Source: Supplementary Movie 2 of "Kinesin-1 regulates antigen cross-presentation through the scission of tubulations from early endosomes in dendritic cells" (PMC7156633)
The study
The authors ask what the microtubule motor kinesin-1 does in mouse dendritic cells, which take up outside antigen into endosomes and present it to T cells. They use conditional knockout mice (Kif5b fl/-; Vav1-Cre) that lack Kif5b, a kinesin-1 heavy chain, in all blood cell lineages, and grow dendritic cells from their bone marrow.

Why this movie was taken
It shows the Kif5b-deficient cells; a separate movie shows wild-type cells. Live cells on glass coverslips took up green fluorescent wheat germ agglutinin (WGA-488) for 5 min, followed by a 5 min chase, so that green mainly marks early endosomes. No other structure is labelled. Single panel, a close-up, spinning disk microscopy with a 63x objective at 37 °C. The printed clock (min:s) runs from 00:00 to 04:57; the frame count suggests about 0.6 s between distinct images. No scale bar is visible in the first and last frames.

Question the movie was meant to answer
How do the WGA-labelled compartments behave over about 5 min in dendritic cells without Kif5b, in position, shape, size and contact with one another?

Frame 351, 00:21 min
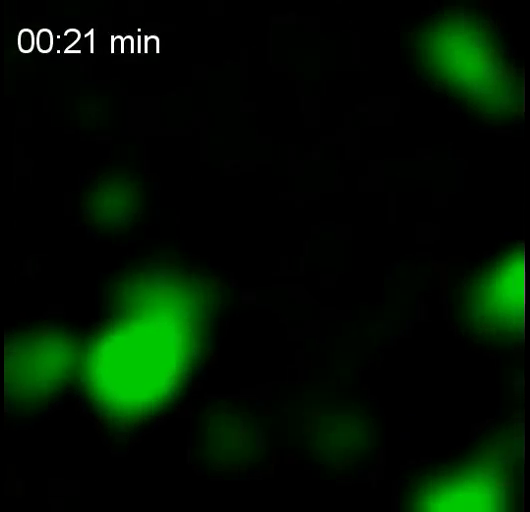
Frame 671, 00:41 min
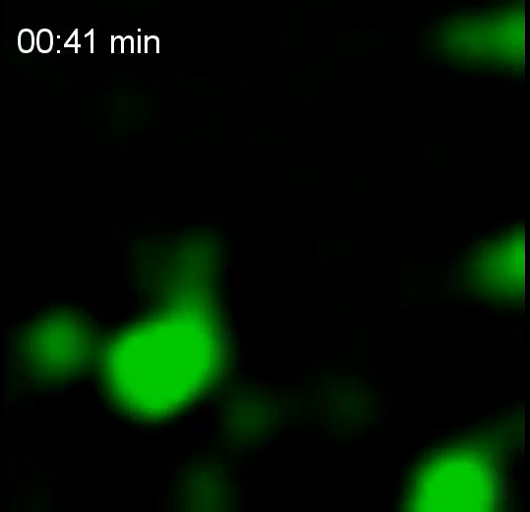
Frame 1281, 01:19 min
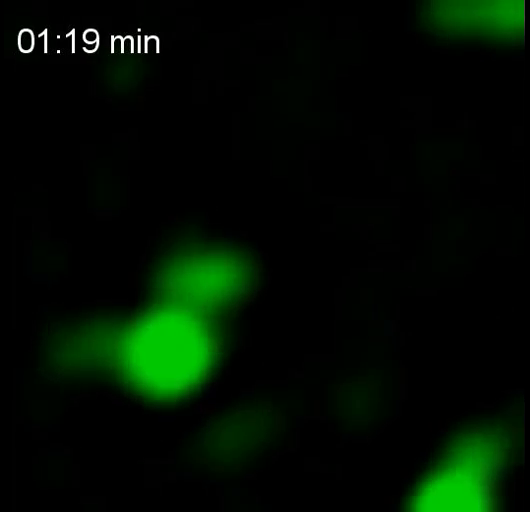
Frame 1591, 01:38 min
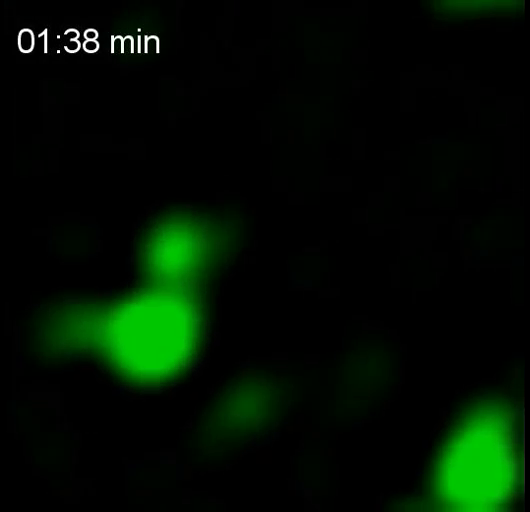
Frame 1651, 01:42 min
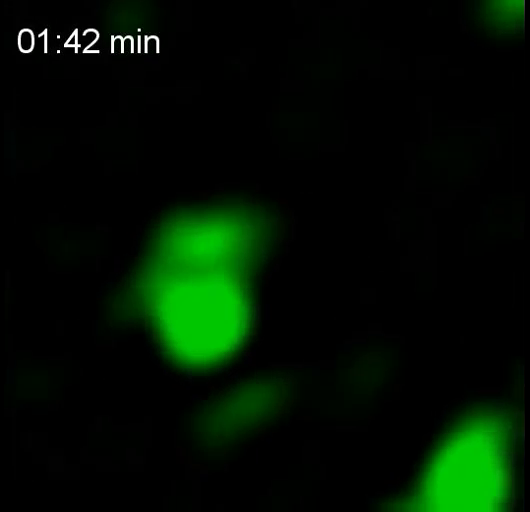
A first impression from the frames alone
Extensions are drawn out, beaded and reabsorbed for about 5 min without a lasting separation. Seen: the large endosome forms a lobe, fork, bead, cap, arc and bead again, and a bud is still joined at the end. The second large endosome does the same until about 02:27. Known: cytoskeletal pulling normally helps endosomal tubules form and divide. Inference: without Kif5b, pulling and neck narrowing persist but final scission, or holding the halves apart, is inefficient. The failing step would then be late, not tubule formation. Carriers below the resolution or detection limit could still leave, and this is one field.

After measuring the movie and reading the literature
Two endosomes stretch arms that stay attached
In one movie of dendritic cells lacking the motor kinesin-1, the arms of two large antigen-carrying compartments keep changing shape without visibly breaking off for good, which is the behaviour the source paper already reports and counts.

Neither the cause nor the failing step can be tested in this movie: it is one field, with one label and no rescue. What can be checked is whether the arms come away. In 2 of 2 named endosomes they do not, visibly and lastingly.

The central body's arm lengthens and shortens, reaching between about 1.7 and 3.5 body radii. A distinct bead could be scored in 406 of 536 frames, and its neck never dropped below 0.64 of the bead's brightness; the same kind of measure reads close to zero for separate neighbours. The bead near 01:38 sinks back into a cap within seconds. A fainter bud at 01:45 stays bridged and is withdrawn by 02:06. At lower right, the second endosome's bud narrows to about a third of its brightness near 02:12, for one frame to 0.12, rejoins, and is gone by 02:27. It lies against the crop edge, so this end is less certain.

Several results count against a simple story. The cores are clipped and blurred, so a gap could be hidden. A faint object enters at 04:04, bridges to the tip for seconds and leaves, so touching vesicles can pass for arms. Two bright bodies at lower left do become lastingly separate near 03:05, though perhaps never joined. Signal around the central body falls by 29%, which bleaching or unseen carriers could give.

The controls lean the expected way, weakly. At the middle threshold, splits lasting ten seconds number 1 here, 3 in wild type, 4 with DMSO, 1 with LatB and 0 with nocodazole. At the highest threshold wild type and knockout both have none, and this movie has more splits overall. Wild-type pieces part visibly but also rejoin. One close-up per condition, of unequal brightness, cannot test genotype.

The genotype claim rests on the paper, which cites this movie for tubulations 'unable to detach', shows this endosome in Fig. 6e and counts undetached arms in 20 cells per genotype in Fig. 6f. From nocodazole it concludes that microtubules serve tubule fission, not formation. Its discussion already allows either recruitment of effectors or pulling. The first reader's inference is therefore the authors' own; cutting, pulling apart and re-fusion remain unseparated. Loss of type I coronins also stalls buds before fission.

Only the stretch, bead and retract cycle is left as unstated detail. The observation is real and already published.

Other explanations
Rivals overlap, so the figures do not sum to one.
1. Weak pulling or low motility, so narrowed parts are not carried apart: about 40%, part of the late-separation reading. For: authors call deficient endosomes less dynamic; the nocodazole movie is similar and more static. Against: this arm changes reach strongly throughout.
2. Docked separate vesicles blurred into one outline: about 20% as main account, likely for parts. For: left neighbour joins the outline, tip object at 04:04 is an incomer. Against: the arm moves with the body for minutes with a bright neck.
3. Carriers leave unseen, below resolution, detection or out of plane: about 25%. For: clipping, one plane, 29% fall in signal, which bleaching could equally give. Against: no visible carrier leaves the arm.
4. Choice of field: about 15%. For: one field, one movie. Against: published per-cell counts.
5. Repeated or spliced frames: rejected.

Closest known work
NEAREST, opened: PMC7156633 (source paper). Same cells, same movie, same observation and same late-step inference. Left over: only a description of the repeated stretch, bead and retract cycle.
PMC9274145 (opened, keyword passages): type I coronin loss stalls late-endosome buds before fission; same kind of stall, different actin and ER cause.
PMC4071412 (opened, keyword passages; review): motors and tension in endosomal fission; KIF5B depletion reduces long-range movement of SNX1 and SNX8; its references list Nath 2007, whose title says Kif5B and Kifc1 are required for motility and fission of early endocytic vesicles. My search did not find that paper to open.
Not opened, search abstract only: PMC5412567 (spastin/IST1 drives tubule fission), PMC5179261 (spastin loss elongates tubules), PMC4021352 (motors give tension for fission).

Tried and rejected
The 04:04-04:11 tip object as a released carrier: rejected, it comes in from the edge. Duplicated frames: rejected. Split counts at threshold 0.15 (this movie 9 with 4 lasting, WT 129 with 15, DMSO 74 with 9, nocodazole 0, LatB 93 with 6): not used, WT, DMSO and LatB are inflated by dim background; in this movie the long ones I traced involve faint, passing or edge neighbours. A row-wise neck profile of the second endosome was confounded by the crop edge and replaced by a bottleneck measure. Central-body area as a check of the growth in Fig. 6g: it shrank here, but bleaching makes this uninformative.

